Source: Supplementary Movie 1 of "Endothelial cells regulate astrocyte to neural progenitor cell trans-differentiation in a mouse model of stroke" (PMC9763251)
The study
The authors ask whether brain endothelial cells stressed by oxygen-glucose deprivation (a dish model of stroke) send signals, including released microvesicles, that affect the identity of astrocytes. They use rat cell cultures and mouse stroke models.

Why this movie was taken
It is a functional test of cultured primary rat astrocytes that had been treated with microvesicles from oxygen-glucose-deprived brain endothelial cells. The cells carry the calcium sensor GCaMP6s (brighter when calcium rises), delivered by AAV 5 days before imaging and driven by hSyn, a promoter chosen for neuronal specificity. Other movies show primary neurons and untreated astrocytes for comparison. One greyscale widefield channel, single panel. The methods give imaging at 10 Hz, 18-21 days after the first microvesicle treatment. There is no printed clock or scale bar; about half of the file's 601 frames are distinct, so playback time is uncertain. Tetrodotoxin (a sodium channel blocker) was used in this experiment; whether it is added in this recording is not stated.

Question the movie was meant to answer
Do the treated cells show changes in calcium signal over time, and if so, in which cells and with what pattern?

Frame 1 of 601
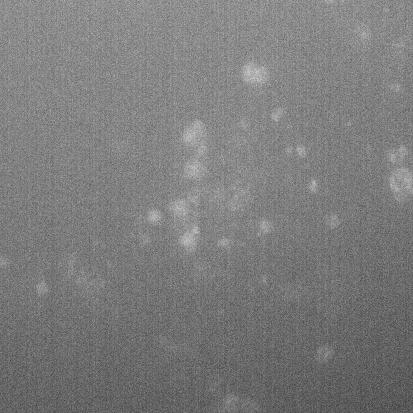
These are cultured rat astrocytes, treated weeks earlier with microvesicles from oxygen-glucose-deprived brain endothelium, and the test is whether any now handle calcium like excitable cells. Their sensor, GCaMP6s, joins a GFP variant to calmodulin and a calmodulin-binding peptide, so calcium binding makes it fluoresce more. In neurons, sodium-channel action potentials open voltage-gated calcium channels, giving abrupt rises across the soma that decay over a second or so. Astrocytes more typically release calcium from the endoplasmic reticulum through IP3 receptors, in slower rises and waves. Time course and synchrony, and sensitivity to tetrodotoxin, could therefore help separate the two.

At the start, a scattered minority of cells or cell fragments carries weak signal, with a loose central cluster and a few outliers, while unlabelled cells would be invisible. Most signals are compact and soma-like, and no clear neurite network can be resolved. One large cell at the edge is brighter around its rim than in its centre, perhaps because the sensor is excluded from the nucleus.

The cells are probably near resting calcium, but a single frame cannot separate calcium from sensor abundance. Nor does expression prove neuronal identity: hSyn can be leaky, and a few contaminating neurons could also express it. Only changes over time can show activity.

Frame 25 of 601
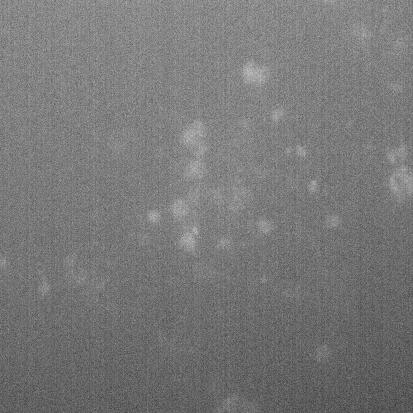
The labelled cells stay at a calcium baseline through this interval: none shows an abrupt rise and decay, and no wave passes from cell to cell. The central cluster, the outlying somata and the large cell with the brighter rim all lose about a tenth of their signal together. A smooth loss shared by cells that are not in contact is more likely bleaching than calcium being cleared.

If each distinct image is one 10 Hz acquisition, this covers only about one to two seconds. GCaMP6s releases calcium slowly, so a sizeable burst of action potentials should have left a glow spanning several images. Its absence argues against strong firing in these cells just now, although single spikes could be lost in such a noisy, dim signal. So brief a silence fits infrequently active neuron-like cells, astrocytes between slow calcium events, or sodium channels blocked by tetrodotoxin, and does not choose among them.

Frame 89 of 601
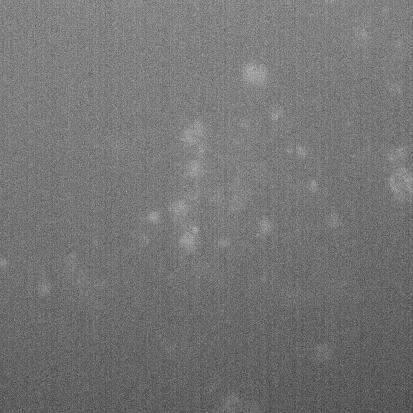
The labelled cells show no calcium event: no soma rises and decays, none flash together and no wave crosses the central cluster. Instead every visible cell, from the brightest isolated one to the small outliers and the large rim-bright cell, fades smoothly by about a further sixth, to roughly three quarters of its starting signal. The common, steady time course points to bleaching of the sensor, because calcium recovery after activity would differ from cell to cell and follow a rise.

If distinct images are 10 Hz acquisitions, the quiet now spans roughly four to five seconds. That makes frequent, strong bursting unlikely, since GCaMP6s would still be glowing afterwards, but isolated spikes could be missed. In other neuronal cultures, network bursts can be many seconds apart, and astrocyte calcium events can be rarer still, so this silence does not yet reveal cell identity or whether tetrodotoxin is present.

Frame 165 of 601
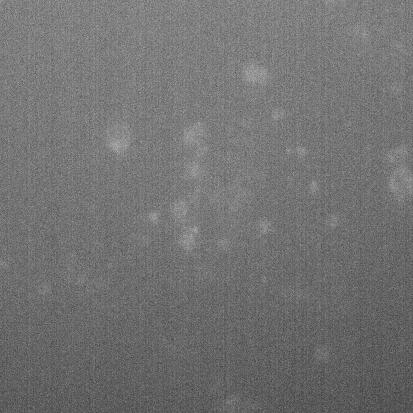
One cell beside the central cluster has now raised its calcium, the first clear event in this recording. It was almost lost in the background, then most of the rise came within about half a second if distinct images are 10 Hz acquisitions, roughly seven seconds into the recording. The signal fills a broad cell body and also lifts two slender processes from opposite ends into view, the longer one faintly traceable for several cell-body widths. The soma stays bright for about another second, dimming only slightly by the end. One end is brighter, perhaps because cytoplasm is thicker there or the nucleus excludes sensor.

The neighbours show no rise, only continued bleaching, so this is neither a network burst nor a spreading wave. A brief spike train opening voltage-gated calcium channels could cause it, with slow GCaMP6s unbinding prolonging the glow, and the bipolar shape suits an immature neuron. But IP3-driven store release can also rise quickly and last, and cultured astrocytes can be bipolar, so one event does not establish a neuronal mechanism.

It also shows that the visible resting cells undercount those carrying sensor: low-calcium cells can be nearly invisible.

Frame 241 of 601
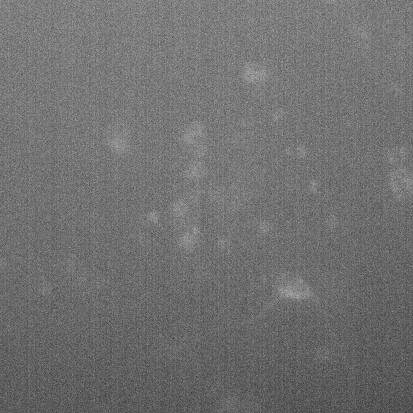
A second cell, below the central cluster, now raises its calcium in three steps about one and a half seconds apart, if distinct images are 10 Hz acquisitions. It was nearly invisible, brightened weakly and sagged, rose strongly and sagged again, then climbed to its brightest. Two processes have become visible at opposite ends of its soma: a thicker, brighter one, and a thinner, fainter one that can be followed further. They did not grow in these few seconds; higher calcium in them lifted them above background.

The first active cell faded, rose again and faded again. Its second rise falls within about two tenths of a second of the second cell's second step, although neither cell's other rises are matched. One coincidence could be chance, or a shared input, such as a synaptic or purinergic signal. The cluster shows no response, so this is not a network-wide burst or a travelling wave.

Repeated spike bursts arriving before GCaMP6s releases its calcium could build such a staircase. After its first peak the first cell lost about half its rise in 1.7 s, within the range of roughly 0.5 to 1.8 s reported for virally delivered GCaMP6s in mouse cortical neurons [PMC4177405]. The slender, opposed processes also fit a neuron-like shape, but repeated IP3-driven store release in a bipolar astrocyte remains possible.

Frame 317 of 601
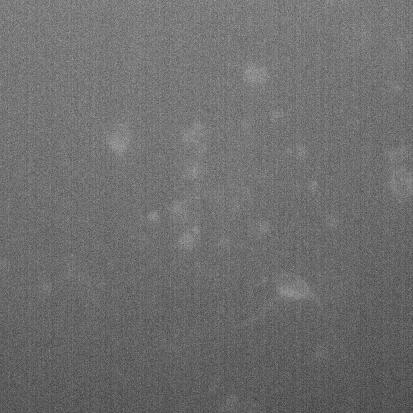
The first active cell raises its calcium for a third time, while the second holds close to its highest level. The first cell's rise takes about half a second if distinct images are 10 Hz acquisitions, then it stays elevated for roughly the next three, with none of the quick decay that followed its earlier rises. The second cell dims by little more than the bleaching seen in the silent cells, so its calcium probably stays near plateau, and its processes remain faintly visible. It shows no clear step with the first cell's rise, and the cluster cells show none either, so nothing suggests a network-wide burst or a travelling wave.

The first cell has now risen about every three seconds, partly clearing calcium in between, which argues against a one-off leak from a dying cell. That pace is quicker than many astrocyte somatic oscillations and leans weakly toward excitable-cell activity. But elevations this prolonged probably need continued calcium supply or slow clearance, beyond GCaMP6s unbinding alone. Repeated or sustained firing, or store release, could provide that supply, and without a known tetrodotoxin status they remain unresolved.

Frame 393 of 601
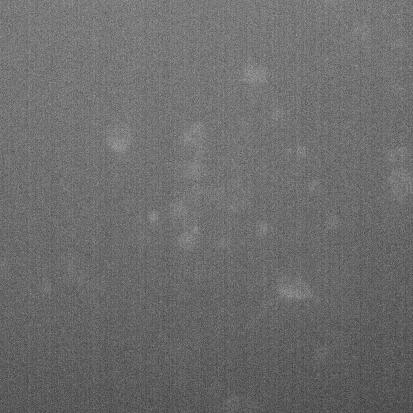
Both active cells keep their calcium raised, with no new large rise. The second cell, below the central cluster, dims gradually by about 15%, but the silent cells lose about a tenth over the same interval, so only a modest part can be calcium falling. Its processes become hard to see, yet they fade in proportion to the soma, so calcium is not clearing first from the thin branches. The first cell makes one small upward fluctuation early on and then eases down at about the bleaching rate, well above its original, nearly invisible state.

The interval lasts roughly four seconds if distinct images are 10 Hz acquisitions, longer than GCaMP6s unbinding after a single brief burst would explain. A small continuing calcium supply, through store-operated entry, tonic firing or sustained depolarisation, probably holds both somata up against their pumps; slow clearance is the alternative.

The absence of fresh steps or neighbour responses weakens the case for regular, strong bursting, but still fits irregular or tonic firing, or store release.

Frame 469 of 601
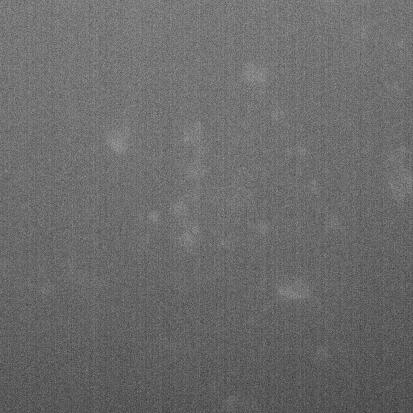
Neither active cell starts a new large calcium rise, and the two now differ. The second cell, below the central cluster, loses nearly a fifth of its signal against about a tenth in the silent cells, so its calcium is probably falling slowly. Its thicker process is almost lost in single images but still faintly above background, and its soma stays well above its nearly invisible starting state. The first cell, beside the cluster, sags briefly and then holds, fading no more than the silent cells do, so its calcium probably stays level. The cluster and outlying somata show only noise and bleaching.

This adds roughly four seconds, if distinct images are 10 Hz acquisitions. GCaMP6s unbinding is too fast to explain elevations this long. Low-level calcium entry or store release, or weak pumping and exchange, probably keeps calcium up. The tail is unlike a single brief spike transient, but it does not identify an astrocyte: in striatal slices, neurons as well as astrocytes show tetrodotoxin-resistant, store-dependent rises, with a median near 18 s in the neurons [PMC3893197]. The missing new rises cannot be credited to tetrodotoxin, because its addition is unknown and pauses also occurred earlier.

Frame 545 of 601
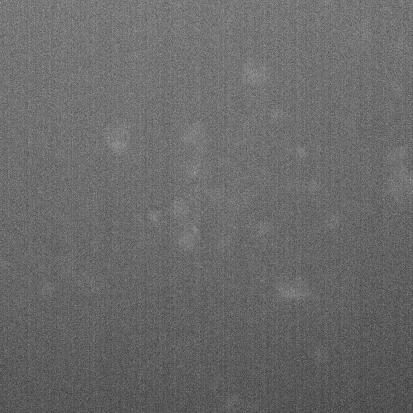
Both active cells now lose calcium slowly without a new rise. The first cell, beside the central cluster, and the second, below it, each dim by about a sixth, whereas the silent cells lose only about 6%, so bleaching alone does not explain the fall. The first cell's brighter end stands out less, and the second is a dim soma whose processes can hardly be made out in single images. Both remain above their nearly invisible starting states. The cluster, the outlying somata and the large rim-bright cell show no change beyond noise and bleaching.

This adds about four seconds if distinct images are 10 Hz acquisitions. Pumps and exchangers may be slowly winning against a small continuing influx, such as store-operated entry, or mitochondria may be slowly releasing calcium taken up earlier; the movie cannot tell which. Any firing that continues is probably weak or sparse, because a strong burst should have produced a visible step. The two cells share this gentle decline, but with no event to time it by, that says nothing about coupling.

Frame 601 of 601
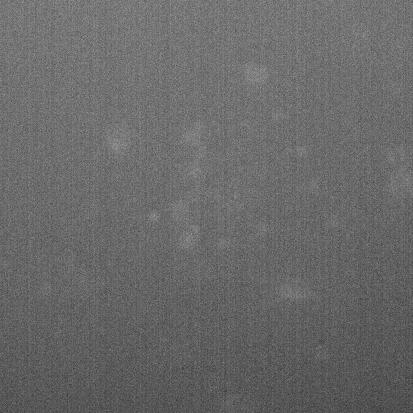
The two active cells end the recording with calcium still raised and no new rise. Over this last interval both dim by about 5%, little more than the silent cells, so further calcium recovery cannot be separated from bleaching. The silent cells are now at little more than a third of their starting signal without one clear event between them. After these last three seconds or so, if distinct images are 10 Hz acquisitions, the elevated state has lasted more than twenty seconds in each cell, so slow clearance or a small continuing calcium supply remains the likely explanation.

Over roughly thirty seconds, then, two treated cells raised calcium, each three times, in bodies with slender opposed processes. One pair of rises was nearly simultaneous, the others were not, and no travelling wave appeared. The fast onset of the first rise is compatible with spiking, while the prolonged elevations are at least as compatible with store release. This recording shows calcium activity without establishing action potentials or neuronal identity; a marked tetrodotoxin addition and lineage tracing of the treated astrocytes would be needed.

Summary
GCaMP6s brightens when it binds calcium, which can enter through spike-opened voltage-gated channels or leave the endoplasmic reticulum through IP3 receptors. Times assume distinct images are 10 Hz acquisitions. For roughly the first 7 s no labelled cell showed an event. A nearly invisible cell beside the central cluster then raised its calcium within about half a second (before frame 165), and rose again at about 10 and 12.5 s. A second dark cell, below the cluster, began at about 8.5 s and climbed in three steps to its peak near 12 s (frame 241). Both revealed two slender processes at opposite ends. Neither made another large rise, and both stayed raised to the end (about 30 s). All silent cells faded smoothly to little more than a third of their starting signal, which is bleaching. Allowing for that, the active cells held a plateau for several seconds and recovered only partly, which suggests continued calcium supply or slow clearance.

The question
Yes, calcium signal changes over time, but in only two clear cells among the treated culture. Frames 165, 241 and 317 show the rises; 393 to 601 show the prolonged elevation. One rise of the first cell coincided with the second step of the other; the rest did not, and no wave or network-wide burst appeared. In the companion recordings, control astrocytes carrying the same hSyn sensor only fade, with no comparable rises. They do visibly express the sensor, so hSyn labelling alone is not proof of a neuron. Primary neurons show one near-synchronous burst that decays by half in about half a second, if timed the same way. Astrocytes with sensor under a ubiquitous promoter show mostly slower rises, several lasting many seconds. The treated cells' onset is nearer the neurons', while their long elevation resembles neither a brief neuronal burst nor one specific cell type. Action potentials and neuronal identity remain unshown: contaminating neurons are possible and tetrodotoxin's status is unknown.

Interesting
First, both responders were nearly dark at rest and had processes, whereas the brighter cells stayed silent and were mostly compact (frames 1 and 317). The bright cells may hold high resting calcium, overexpress sensor, or be autofluorescent, unhealthy or debris. The pattern is clear, the cause uncertain. Ionomycin followed by calcium chelation, with a viability dye and unlabelled controls, would test this.

Second, both cells began responding within about 2 s of each other after a longer quiet, and one later pair of rises fell within about 0.2 s (between frames 189 and 223). This could be chance, a synaptic link, a shared diffusible signal such as ATP, or a response to illumination. Confidence is low with two cells. Longer recordings, varied light doses, and glutamate-receptor and purinergic blockers would separate these.

Third, each cell shifted from stepwise rises with partial decay to a lasting plateau (frames 241 to 469), and the second then declined before the first. They may differ in pumping, store-operated entry or continued firing. I am moderately sure of the shift and less sure of the difference, because bleaching can depend on how much calcium the sensor holds. A ratiometric sensor, store-depletion and channel blockers, and patch recording followed by neuronal and astrocyte staining would test this.

